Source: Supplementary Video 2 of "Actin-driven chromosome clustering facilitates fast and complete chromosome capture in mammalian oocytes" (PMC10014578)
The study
The authors film live porcine oocytes, and use some human oocytes, to study how chromosomes behave in meiosis I between nuclear envelope breakdown (NEBD) and spindle assembly, and test the roles of the cytoskeleton with drugs and injected constructs.

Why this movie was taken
It is part of the basic description of untreated porcine oocytes. Chromosomes are magenta (H2B-mCherry) and microtubules green (EGFP-MAP4). Three oocytes are shown one after another, chosen by chromosome arrangement before NEBD: Part I, fully dispersed; Part II, partially gathered around the nucleolus; Part III, completely gathered around the nucleolus. The nucleolus and nuclear envelope are not labelled. Each image is a confocal projection of 15 sections, 3 µm apart. The printed clock is hours:minutes with 00:00 at NEBD, and is read separately for each part; the frame interval is not stated. Scale bar 10 µm. The file opens with a text card, and many frames are repeats.

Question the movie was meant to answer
How do the positions of chromosomes and the microtubule signal change over time after NEBD, and does this differ with the starting arrangement?

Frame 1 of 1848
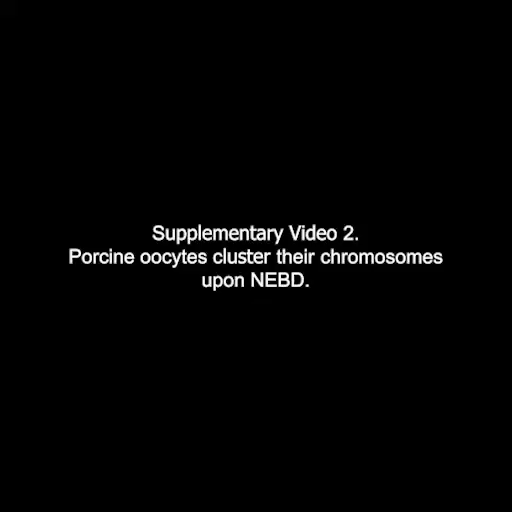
A fully grown pig oocyte waits in prophase of meiosis I with its paired homologous chromosomes inside a very large nucleus, the germinal vesicle, which also holds a prominent nucleolus. When CDK1 activity rises, the nuclear envelope breaks down and the chromosomes meet the cytoplasm. Mammalian oocytes lack centriole-containing centrosomes, so from other work we know that microtubules must grow and be organised around the chromosomes and acentriolar material, slowly, over hours. That creates a problem: chromosomes scattered through a big nucleus could be left outside the forming spindle, and lost chromosomes mean aneuploid eggs. Something probably has to gather them first; actin, microtubules or both could supply the force, and this untreated series alone cannot separate them.

H2B-mCherry will report chromosome position, and EGFP-MAP4, which binds microtubules, will report where they accumulate. Comparing dispersed, partly gathered and fully gathered chromosomes asks whether oocytes reach the same compact state from different starts, and whether gathering precedes or accompanies microtubule assembly.

No oocyte is visible yet, so its state cannot be read. The opening card announces that chromosomes cluster upon NEBD, which is the authors' conclusion, still to be checked against the images.

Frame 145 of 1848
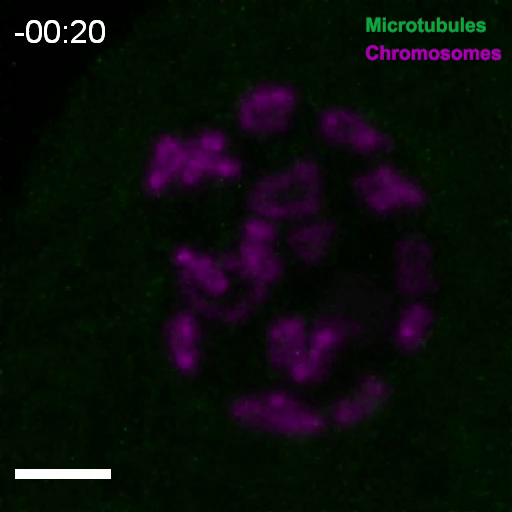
This first oocyte, 20 minutes before NEBD, still holds its chromosomes far apart inside the germinal vesicle. H2B-mCherry marks about fifteen separate condensed masses spread over roughly 30 by 37 µm. Pig oocytes carry 19 bivalents, so the larger lumpy masses probably contain more than one. Many masses trace a rounded outline, which suggests that they lie against the inner face of the nuclear envelope. Those that seem central could be on its upper or lower surface, since the projection flattens depth.

EGFP-MAP4 is faint and diffuse in the cytoplasm and weaker among the chromosomes, with no aster or bundle near them. The intact envelope probably keeps tubulin and MAP4 mostly outside, so microtubules have little access to chromatin yet.

This sets the hard case: once the envelope opens, chromosomes will have to cross up to tens of micrometres to meet. No movement can be judged from this single time point.

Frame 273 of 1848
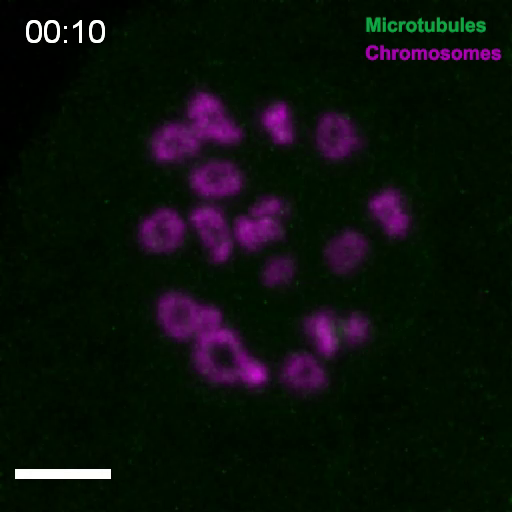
The germinal vesicle has opened and its chromosomes have begun to gather, before any clear microtubule array forms around them. Their layout held almost steady up to NEBD. In the next ten minutes their longest span fell from about 38 to 32 µm, although gaps of many micrometres remain. EGFP-MAP4 shows no aster or bundle, so the earliest gathering probably does not need a large microtubule array. Actin or collapsing envelope remnants could pull instead, and sparse microtubules below detection remain possible.

The bivalents also condense. Large, thin rings at NEBD, probably homologues joined by chiasmata near both ends, become smaller, brighter ovals, and close to the expected 19 bodies can now be distinguished.

At NEBD, EGFP-MAP4 fills a sphere about 7 µm across, probably the nucleolus taking up or binding the probe as the nuclear barrier fails. Ten minutes later the sphere is gone, suggesting nucleolar disassembly. A faint patch between two nearby chromosomes could be its residue or the first microtubules.

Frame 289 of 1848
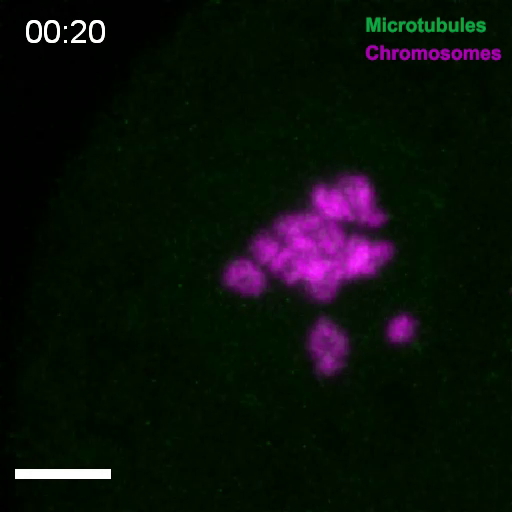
The oocyte gathers most of its chromosomes between 10 and 20 minutes after NEBD, still without a visible microtubule array. Separate bivalents now form one lumpy cluster about 18 µm long, and the longest span of the whole set falls from about 33 to 21 µm, more than in the first ten minutes. Two bodies lag, one about 1.5 µm from the cluster and a smaller one about 5 µm away, so gathering is not fully synchronous. Only relative distances count, because the whole oocyte shifted in the field, and overlap in depth may exaggerate the compaction.

EGFP-MAP4 forms no aster or bundle around the cluster or leading to the laggards, but its diffuse signal is about a third stronger within a few micrometres of the cluster than far out in the cytoplasm. That could be free probe concentrating in the former nuclear space, as soluble tubulin does in C. elegans oocytes (PMC11222656), or sparse microtubules. Gathering therefore runs ahead of any organised array. A contracting actin network, which collects chromosomes in starfish oocytes (PMC6080919), is one candidate for the force. The faint patch seen between two chromosomes has gone, so it did not seed a lasting array.

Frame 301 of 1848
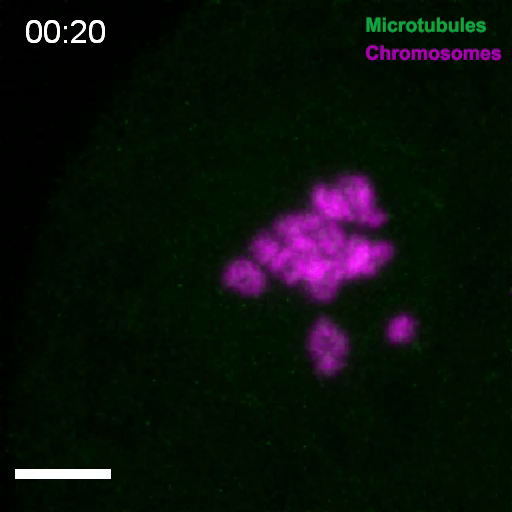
The oocyte has not moved on: the clock still reads 00:20 and this is the same time point held, so the unchanged chromosome positions do not mean that gathering has paused.

A second look does refine the microtubule reading. A very faint EGFP-MAP4 wisp lies beside the smaller lagging chromosome, on its side facing away from the cluster. It could be a few early microtubules or just background, and its presence in repeats of one image does not confirm it. If real, the wisp is in the wrong place to be a visible tether between that chromosome and the cluster, although microtubules could also push from behind. The main cluster carries a weak excess of EGFP-MAP4 over and around it, but no rim, strand or aster. Free probe in the former nuclear space or a few microtubules would both give this, so gathering still runs ahead of any organised microtubule assembly. The next time point should show whether both laggards are still being drawn in and whether microtubules build up around them.

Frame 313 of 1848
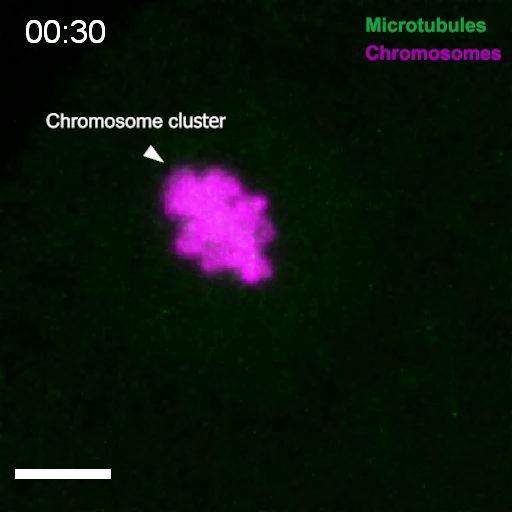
The oocyte has brought all its visible chromosomes together within 30 minutes of NEBD. Both laggards have joined the rest in one compact mass, and the longest span of the whole set has fallen from about 21 to 15 µm. The more distant chromosome closed a gap of about 5 µm in at most ten minutes, so inward movement averaged about 0.5 µm per minute or more. No separate body remains in view, although overlap and very bright H2B-mCherry prevent a count of all 19 bivalents.

EGFP-MAP4 still shows no aster or bundle, and the wisp beside the smaller laggard left no lasting array. A weak, structureless haze now surrounds the cluster, about 1.6 times the distant cytoplasm at the chromosome edge and fading over about 8 µm. Some of it may be free probe, but the first microtubules are probably accumulating here as the last chromosomes arrive. Long-range gathering therefore precedes an organised array but may overlap with early microtubule growth. Contracting actin remains a good candidate for the long-range force. A single mass probably lets later microtubules build one spindle around all the chromosomes rather than having to find each one.

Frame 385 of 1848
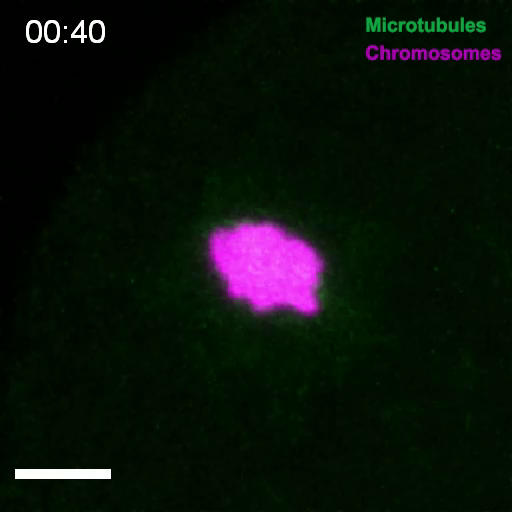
The oocyte is building up microtubules around chromosomes it has already gathered, while the cluster still tightens. At 40 minutes the EGFP-MAP4 haze has sharpened into a thin, uneven rim, about twice the distant cytoplasm at the cluster's edge, with weak signal reaching several micrometres outward. No spindle pole, aster or bundle is visible. In other oocytes, a Ran-GTP gradient from chromatin and acentriolar microtubule-organising material promote microtubule growth near chromosomes; either could act here, but neither is labelled.

The chromosomes also pack more tightly: gaps between bivalents at the cluster's edge fill in, and its longest span falls from about 15.5 to 14 µm. Rotation could explain part of this small change. Because it coincides with the growing rim, early microtubules might help to press the cluster together. A pig oocyte fixed about 30 minutes after NEBD in a companion movie of this study has looped microtubules wrapped around its chromosome cluster, a structure too fine to resolve here. The oocyte margin moved with the cluster, so most of its displacement is probably whole-cell drift.

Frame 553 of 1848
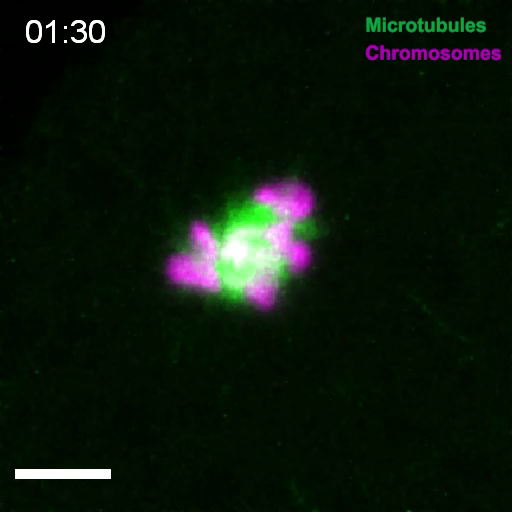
The oocyte now builds a spindle from within its gathered chromosomes, and the cluster opens up again as microtubules grow among them. At 50 minutes, the time the authors mark as spindle onset, EGFP-MAP4 shows a few faint strands beside chromosomes at their tightest, with a longest span near 12.5 µm. Over the next 20 minutes the rim strengthens, clefts open between bivalents, and microtubules fill them. By 90 minutes a dense microtubule mass about 10 µm long occupies the middle, and the chromosomes sit mostly around it, spanning about 18 µm.

The chromosomes therefore went on tightening while microtubules first accumulated, then spread once a dense mass grew between them. Its growth probably pushes chromosomes outward. In mouse oocytes, microtubules likewise first form an apolar ball, and chromosomes move along its surface before biorientation (PMC12457643); chromokinesins, which drive arms along microtubules, are one candidate here. Chromosomes overlapping the bright core may lie above or below it. No two distinct poles are visible, so bipolarity is still to come.

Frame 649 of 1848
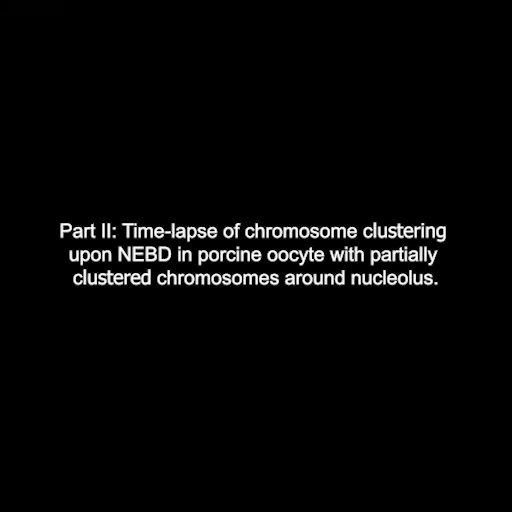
The first oocyte thickens its microtubule mass into a rounder ball that carries the chromosomes on its surface, and its record ends at two hours without a bipolar spindle. Between 90 and 120 minutes the EGFP-MAP4 mass grows from an uneven body about 10 by 7 µm to roughly 12 by 10 µm. The chromosomes do not keep spreading: their longest span dips from about 18 to 16 µm, then returns to about 17.5 µm. They probably rearrange around the ball, and rotation also alters the projected span. Bright overlaps in the middle fit bivalents above or below the core. No chromosome is visibly left behind, so early gathering has probably kept the set within reach of one spindle. The bipolarity I expected lies outside this record.

The next oocyte, announced by a card, starts with chromosomes partly gathered around the nucleolus. If gathering does not depend on the starting layout, they should travel less yet still become compact before a microtubule array forms.

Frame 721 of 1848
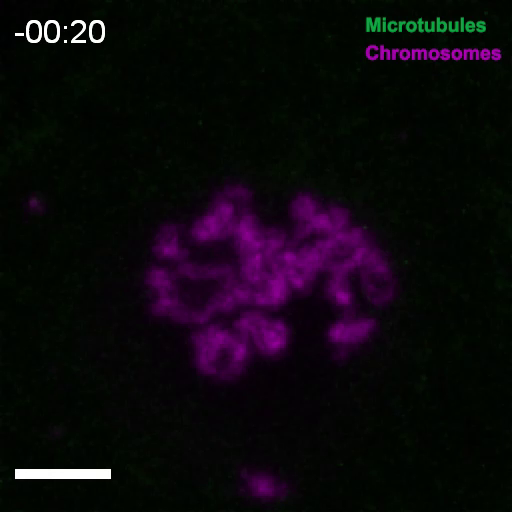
The second oocyte, 20 minutes before NEBD, already holds most of its chromosomes in one loose group, but it has not brought the whole set together. H2B-mCherry shows thick, looped bivalents over about 26 by 20 µm, many of them touching or overlapping. On one side they curve around a rounded, chromatin-poor space roughly 10 µm across, probably the unlabelled nucleolus, and the strand crossing that space may run over or under it. One body lies about 10 µm outside the group, so the full span is still about 33 µm, not far below the first oocyte's. A fainter speck on another side, more than 10 µm away, may not be a chromosome at all.

EGFP-MAP4 is very faint, with no array near the chromatin, so this partial grouping does not depend on visible microtubules. It probably reflects attachment to the nucleolus. The outlying body is now the useful test: nucleolar association cannot bring it in, so its capture after NEBD would require active gathering.

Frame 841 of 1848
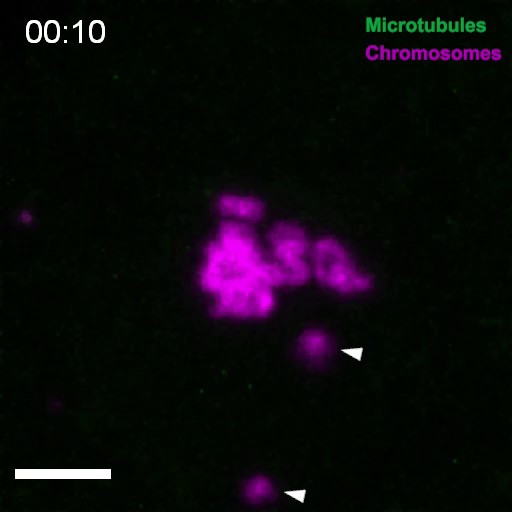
The second oocyte gathers its main chromosome group quickly once the envelope opens, but it has not yet captured its outliers. The group stays loose up to NEBD, spanning about 24 µm, then shrinks to about 18 µm in ten minutes. A dense mass forms at or beside the former nucleolus site, while some bivalents remain distinct at its edge. EGFP-MAP4 briefly fills the labelled nucleolus at NEBD and is gone ten minutes later, as in the first oocyte. Nucleolar disassembly could release the chromosomes and remove an obstacle between them, but by itself it would not pull them together.

Two marked chromosome bodies lag. The nearer, which stood apart from the group only by NEBD, narrows its gap from roughly 5 to 4 µm; the farther goes from about 14 to 16 µm, because the main group contracts away from it. A pull that acts unevenly, or reaches distant chromosomes later, is possible. No EGFP-MAP4 array appears around the group or laggards, again placing early gathering before bulk microtubule assembly. The farther body's capture remains untested.

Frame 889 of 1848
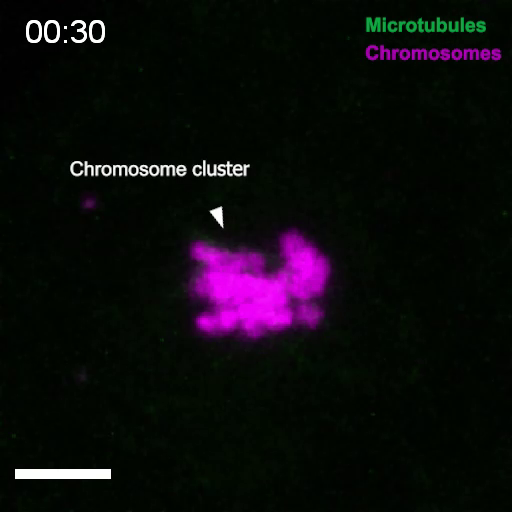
The second oocyte captures both outlying chromosome bodies by 30 minutes, which answers the open test: nucleolar association did not hold the outliers, so something must have drawn them in. The full span falls from about 32 to 27 µm by 20 minutes, then to 15–16 µm, close to the dispersed oocyte at the same time. The main group barely shortens before 20 minutes, while two bodies still lie roughly 5 and 11 µm away. If their sizes identify them, the farther body has closed about 5 µm and the nearer none; depth is flattened, so this is uncertain. Capturing the farther one within the next ten minutes implies about 1 µm per minute. Two faint specks also come closer, but their identity is unknown and cell movement may contribute.

EGFP-MAP4 shows no tether to the laggards. At 20 minutes a weak haze surrounds the main group, and by 30 minutes distinct faint strands run along one cluster edge, where the signal is about 1.6 times the distant cytoplasm. These are probably the first microtubules, appearing as the last chromosomes arrive. An inward contraction of actin could explain the long-range capture, but nothing here reports actin.

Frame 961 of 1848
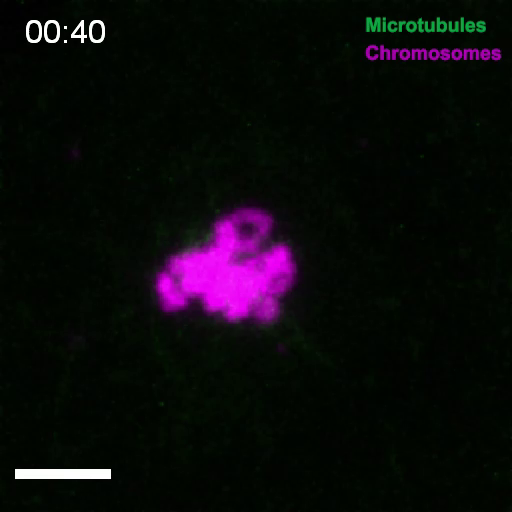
The second oocyte has slowed its gathering and is assembling its first microtubules around the collected chromosomes. Between 30 and 40 minutes the cluster's longest span stays near 15 µm while its outline changes, so bivalents are rearranging or the whole cluster is turning more than packing tighter. One bivalent at its edge now shows as an open ring about 5 µm across, probably homologues joined by chiasmata near both ends and seen face-on.

EGFP-MAP4 strengthens along the cluster edge, with faint strands that cross the chromosomes and a few that extend several micrometres into the cytoplasm. No pole or aster is visible. Strands lying along and over the cluster could be wrapping it or passing above and below; the projection cannot tell. This matches the first oocyte's timing despite the different starting layout.

The two unidentified specks no longer approach together: one lies farther from the cluster and one nearer, and similar faint specks appear elsewhere. They are therefore weak evidence for a broad inward contraction.

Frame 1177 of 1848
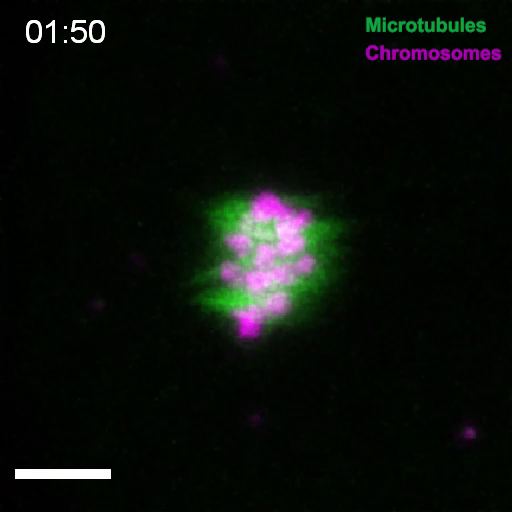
The second oocyte converts its gathered cluster into a broad microtubule array with fibres ordered along one axis. The cluster first tightens, its span falling from about 15 to 13.5 µm by 60 minutes, although rotation may contribute. The authors mark spindle onset then, at a faint EGFP-MAP4 patch beside the chromosomes, ten minutes later than in the first oocyte.

Microtubules then fill the cluster and, by 90 minutes, separate many bivalents around a shared core, probably by pushing them outward. By 110 minutes, roughly parallel fibres extend from both sides of a loose chromosome band about 16 by 10 µm, giving a barrel-like array roughly 16 µm long. Motors have probably begun to sort the microtubules into two opposed sets, as KIF11 does in the ball-shaped spindle of mouse oocytes (PMC12457643), while kinetochore attachments and chromokinesins could be bringing bivalents toward the middle. Neither end is focused, and alignment is incomplete.

The faint specks never join the spindle, so they are probably not chromosomes.

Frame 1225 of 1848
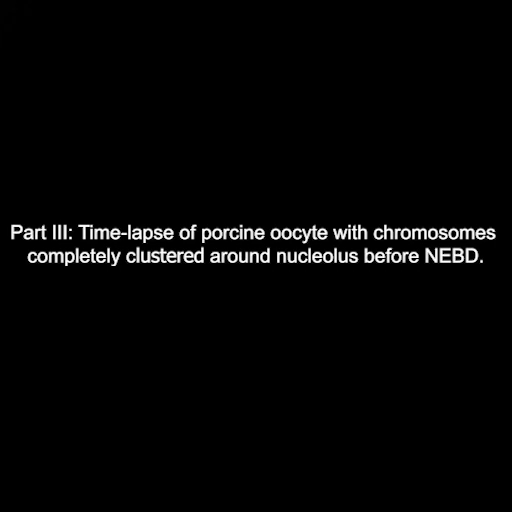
The second oocyte is still sorting its chromosomes within the microtubule mass, and its record ends at two hours without a stable metaphase plate. Between 110 and 120 minutes the loose band opens, from about 16 by 10 µm to 17 by 12 µm. Several bivalents now sit at the edge of the array, including an open ring about 4.5 µm across, while EGFP-MAP4 fills the space between them. Unstable kinetochore attachments and microtubules pushing on chromosome arms could both move bivalents this way, though rotation may add to the change. Fibres still extend from both sides and gather into thick bundles running mostly along one axis, so bipolar order is keeping up even as the chromosomes spread, but the ends remain unfocused. No marked chromosome body is left outside.

The third oocyte starts with its chromosomes described as completely gathered around the nucleolus. With few or no outliers expected, it asks whether the set still compacts after NEBD, once the nucleolus disassembles, and before microtubules accumulate.

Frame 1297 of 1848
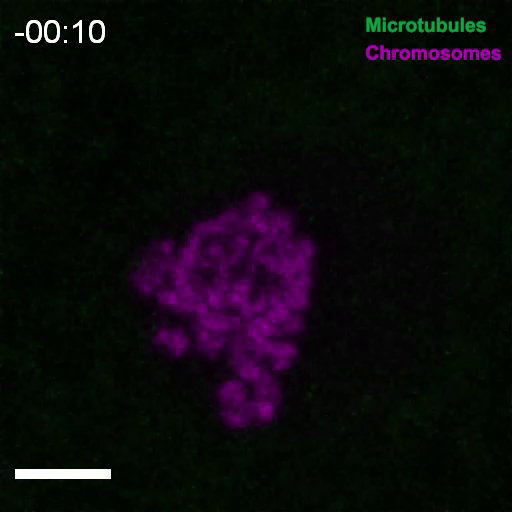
The third oocyte, 10 minutes before NEBD, holds its chromosomes in one connected group, probably anchored to the nucleolus. H2B-mCherry outlines a rounded meshwork about 13 µm across with small chromatin-poor gaps. This fits looped bivalents draped over the nucleolar surface, with its near and far sides flattened together by projection. The whole set spans about 25 by 19 µm, against a longest span of roughly 33 µm in the second oocyte before NEBD. "Completely clustered" is still loose: a lobe extends from the main group, and one body appears separated by about 1 µm.

EGFP-MAP4 is very faint, with no array near the chromatin, so this grouping too needs no visible microtubules. The test is now compaction rather than long-range capture: nucleolar loss alone should free these chromosomes, whereas active gathering should shrink the set toward the 15 µm the other two oocytes reached by 30 minutes.

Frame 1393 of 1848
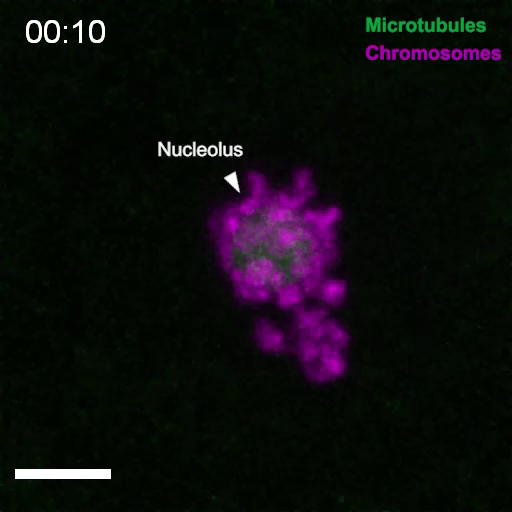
The third oocyte packs its main chromosome group more tightly after NEBD, but its nucleolus still stands in the middle. The group changes little up to NEBD, then narrows from about 18–19 to 14 µm in ten minutes as the bivalents condense into brighter, more distinct bodies. The lobe and one body about 1.5 µm away remain outside, so the full span stays near 22–23 µm and long-range gathering is still untested.

EGFP-MAP4 now fills a sphere about 9 µm across inside the chromosome shell. Its even, strand-free signal probably reflects probe entering or binding the nucleolus rather than a spindle. The other two oocytes showed this at NEBD and had lost it by ten minutes; here it appears later, perhaps because NEBD is timed only to the nearest image, or because disassembly is slower. Compaction therefore begins before nucleolar loss, and no microtubule array is visible outside the sphere. The remaining nucleolus may limit how far the shell can close.

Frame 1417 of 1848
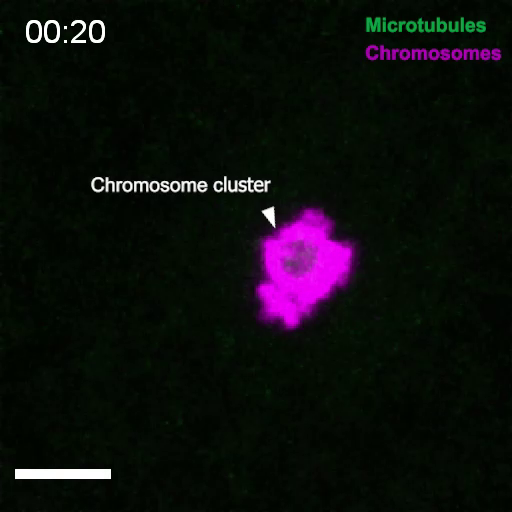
The third oocyte pulls its whole chromosome set into one compact cluster between 10 and 20 minutes after NEBD, as its nucleolus shrinks. The lobe and the separate body have both joined the main group, and the full span falls from about 23 to 13 µm, already below the 15 µm that the other two reached at 30 minutes. A closer starting layout therefore probably shortens gathering rather than removing the need for it.

The EGFP-MAP4 sphere has shrunk from about 9 to 4 µm and stays brighter than the cytoplasm inside the chromosome shell, so the dim, chromatin-poor space is probably a nucleolar remnant rather than an empty gap. Losing this core would let the surrounding shell close, but would not draw in the lobe, so an active inward force is likely. Rotation could shorten the projected span, but the group is also narrower. EGFP-MAP4 shows no fibres outside, only a weak haze about 1.5 times the distant cytoplasm, which could be free probe in the former nuclear space or the first microtubules. Contractile actin remains a candidate. Stronger H2B-mCherry fits denser packing, though saturation hides individual bivalents.

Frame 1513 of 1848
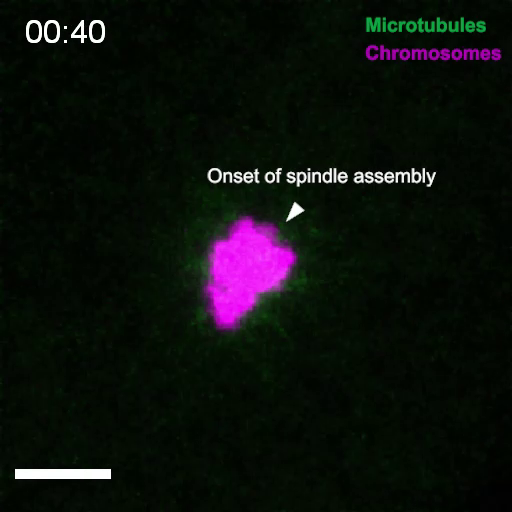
The third oocyte nearly closes its chromosome cluster while it assembles microtubules around it. By 30 minutes the chromatin-poor space is gone, so the nucleolar remnant has probably dissolved and the bivalents have closed in, although rotation could hide a gap behind other chromosomes. The longest span falls only from about 13 to 12.5 µm and then holds to 40 minutes, so most gathering was over by 20 minutes.

EGFP-MAP4 forms a clear haze around the cluster at 30 minutes, about 2.5 times the distant cytoplasm at its edge. By 40 minutes, which the authors mark as spindle onset, it is brighter and reaches a few micrometres outward in fine, uneven strands, with no visible pole. Chromatin-derived signals such as Ran-GTP could promote this growth: in a companion movie of this study, a pig oocyte carrying inactive Ran T24N gathers its chromosomes but builds no normal spindle.

The marked onset comes earlier than in the dispersed (50 minutes) and partly gathered (60 minutes) oocytes. That order does not follow the starting layout, and there is one oocyte of each type, so it cannot show that closer chromosomes speed assembly. All three, however, gather most chromosomes before an organised microtubule array is visible.

